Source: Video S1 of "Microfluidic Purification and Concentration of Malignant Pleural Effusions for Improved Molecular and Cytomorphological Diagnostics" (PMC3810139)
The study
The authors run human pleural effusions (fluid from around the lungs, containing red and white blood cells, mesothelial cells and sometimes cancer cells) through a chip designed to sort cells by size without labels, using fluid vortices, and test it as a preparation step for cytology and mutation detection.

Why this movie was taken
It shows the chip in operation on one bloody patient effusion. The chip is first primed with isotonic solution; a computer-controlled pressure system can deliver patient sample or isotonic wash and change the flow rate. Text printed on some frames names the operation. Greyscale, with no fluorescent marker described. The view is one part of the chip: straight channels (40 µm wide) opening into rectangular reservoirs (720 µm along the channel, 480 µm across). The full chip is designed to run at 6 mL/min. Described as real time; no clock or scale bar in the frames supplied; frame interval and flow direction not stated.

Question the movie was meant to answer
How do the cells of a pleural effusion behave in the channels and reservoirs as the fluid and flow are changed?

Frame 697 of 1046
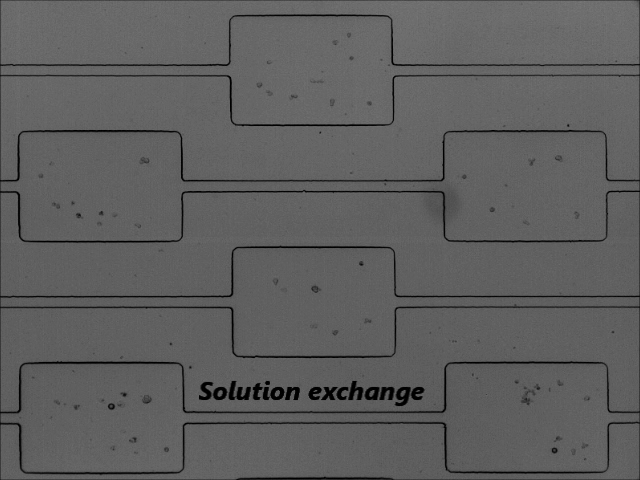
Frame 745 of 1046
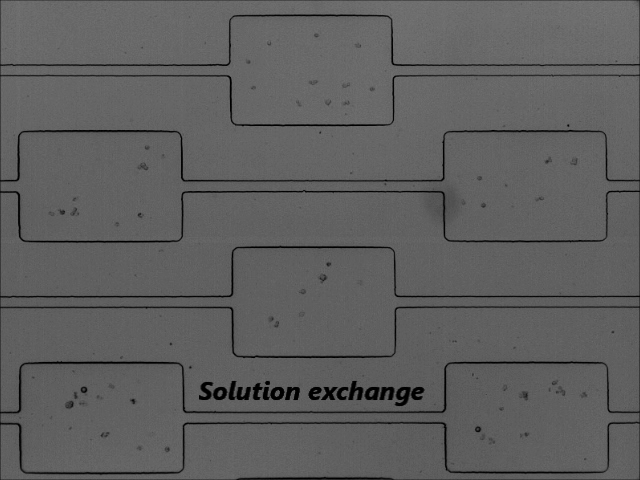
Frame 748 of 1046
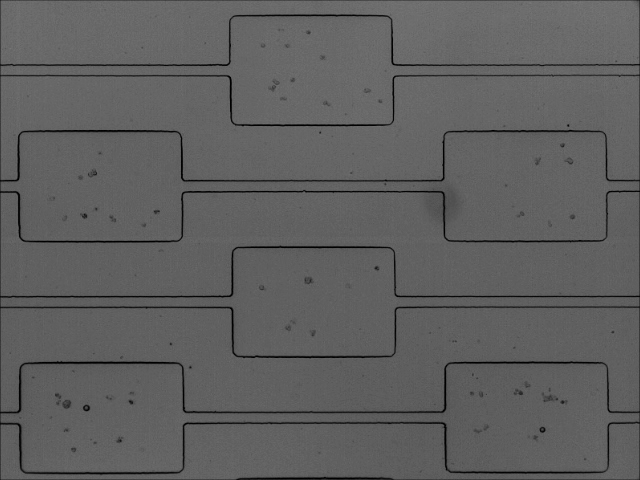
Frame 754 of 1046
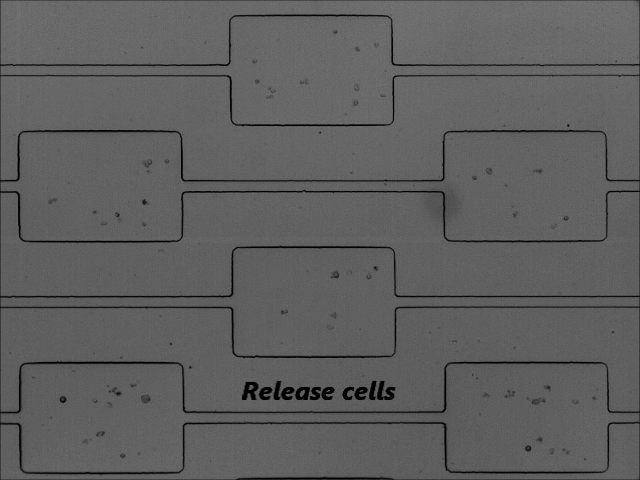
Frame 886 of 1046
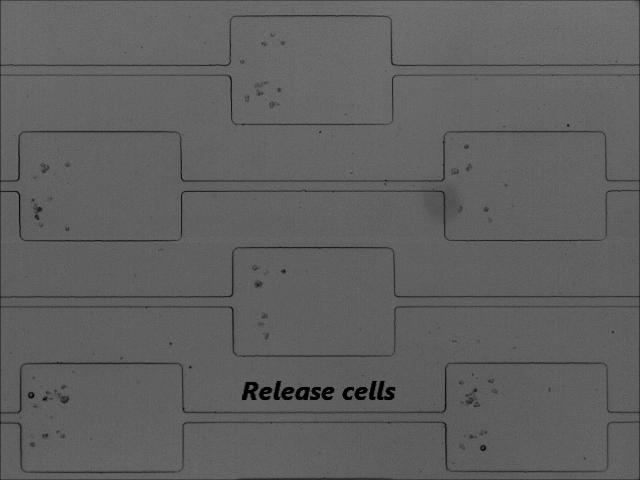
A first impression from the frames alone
Trapped bodies keep different orbits: the big cluster stays near the vortex interior, a small dark body runs outside it and leaves first. Seen: in nearly every shown frame from 687 to 925 the lobed cluster lies about a quarter to half of the way from jet to side wall, while a smaller, darker body usually lies well outside it, near two-thirds or more; at 776 it is on the jet side, as an orbit enclosing the cluster would require. On release the dark body is already at the side wall by 925 and gone from the flank by 955. The cluster is still beside the inlet at 985 and near the outlet only at 1015. In the farthest channel, a ringed body likewise leaves before the large cluster. Established: inertial lift depends steeply on size, so equilibrium orbits can differ between sizes. Inference: the vortex may fractionate its catch by size, density or deformability, and a slow flow ramp-down could elute it in order rather than only dump it. The notes link release to orbit position but do not report this persistent layering. The sample is small and identities are inferred from appearance.

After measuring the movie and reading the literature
Bigger trapped cells tend to circle further in
In one recording of tiny whirlpools catching cells from lung fluid, larger cells or clumps circled nearer the centre than small ones in 10 or 11 of 12 whirlpools (clearly in 7), and in the two examined closely the biggest clump was the last of its group to leave when the flow was turned down.

The chip catches cells from a bloody pleural effusion in paired whirlpools beside each jet. The first reader said that in one whirlpool a lobed cluster circles near the centre while a small dark body circles outside it and leaves before it. That holds. After an edit between frames 687 and 689, the dark body lay further out in 41 of 41 frames in which both could be scored, even when the orbit centre was taken from the other 11 whirlpools. Two further bodies lie between them, but their order is not secure: ringed beyond cluster in 27 of 37 frames, ringed beyond faint in only 19 of 32.

Is it a rule? Across 12 whirlpool flanks, projected area and orbit radius were negatively related in 11 of 12, or 10 of 12 when the two ringed bodies are kept or all bodies are used; 7 of 12 are clear. Shuffling bodies within flank and frame gave no relation. Against it, four flanks are weak and one is opposite, and the relation weakens when bodies over 60 px are left out. In the farthest channel small cells sit barely outside the big cluster.

During release the loops shrink into the inlet corners and bodies escape along the side wall. In the named flank the ringed cell left first (905), then the dark body (941-949), the faint body (957), and the cluster last, after 1009. So order does not simply follow orbit. In a flank of the farthest channel the big cluster was again last. These are the only two flanks followed body by body. Over all flanks, bodies near the side wall during frames 871-950 were smaller than those still inside (median 29-31 v 38-41 px; 63 detections, not independent bodies).

Seen: the layering, the tendency with size, and the cluster leaving last in two flanks. Untested: the cause. Inertial lift, which grows steeply with size, is the likeliest, but density, softness, depth and crowding remain. Whether fractions could be collected is also untested.

The source paper already says size-dependent lift gives larger cells stable orbits, and releases the catch by dissipating the vortices. Its trapping figure shows one orbit and trapped clumps, and its size figure reports the whole catch; in what I read it does not compare orbits among trapped bodies or report an order of release. The other vortex papers I could open did not plot it in the parts read, but key bead and simulation papers were unavailable. I rate it a real, modest case of known physics from one run of one patient sample.

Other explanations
1) Density, deformability or another property, not size, sets the orbit (about 0.25 as main cause). For: the two high-contrast bodies checked in C1U and D1U run outermost; 5 of 12 flanks show weak or opposite size relations. Against: contrast has no common sign across flanks (-0.56 to +0.37). 
2) Depth: bodies at different heights in the chamber ride different streamlines and focus changes apparent area (about 0.1). For: the faint body looks defocused and breaks the size order. Against: cluster and dark body are both sharp, with areas constant round the loop. Not directly testable here. 
3) Crowding: a large body occupies the centre and pushes others out (about 0.05 as sole cause). For: the trend weakens when bodies over 60 px are dropped. Against: it persists among those under 60 px in 10 of 12 flanks, though the large bodies were still present, and it is clear in sparse flanks with about 3 bodies (B1U, B2U, B2L). 
4) Artefact: the splice precedes the measured window; the choice of centre changes the middle bodies but not cluster v dark; frame skipping hides speed and direction, not loop extent; merges could inflate area.

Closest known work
Nearest opened: PMC3810139 (passages and Results): same device; size-dependent lift gives entry and stable orbits for larger cells. Left as new: among bodies already trapped, larger ones tend to orbit further in (10-11 of 12 flanks), and the cluster left last in the two flanks followed. 
PMC6780945 (opened, passages and one section; review): lift a^3, migration a^2, up to 25 particles per reservoir, release at lower flow; no orbit radius v size found in the parts read. 
PMC4914319 (opened, passages; Vortex HT): same trap and release; no layering found. 
PMC5357946 (opened, passages; vortex electroporation): orbiting cells, release at lower pressure; no layering found. 
PMC13029108 (opened, passages): central and outer vortex trajectories, not by size. 
PMC3171489 (id guessed from memory) could not be opened. From memory only, bead and simulation papers on cavity vortices report size- or Reynolds-dependent limit-cycle orbits; this is a lead I could not check and the layering may already be known there.

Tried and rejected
Strict nesting of all four bodies: not held, because with an independent centre ringed v faint is 19/32 and ringed v cluster 27/37. Strict outer-first release: rejected, ringed cell left before the dark body. '11 of 12' as the only count: it depends on excluding ringed bodies; 10 of 12 otherwise. Contrast as the predictor: no common sign. Survival by size class: not relied on, since the large class rises from 6.3 to 7.8 per frame through merging. Frame 687: rejected because of the splice. Frame-to-frame linking: not attempted, jumps of tens of pixels. Ten literature searches, several off-topic, found no open paper with orbit radius against size.

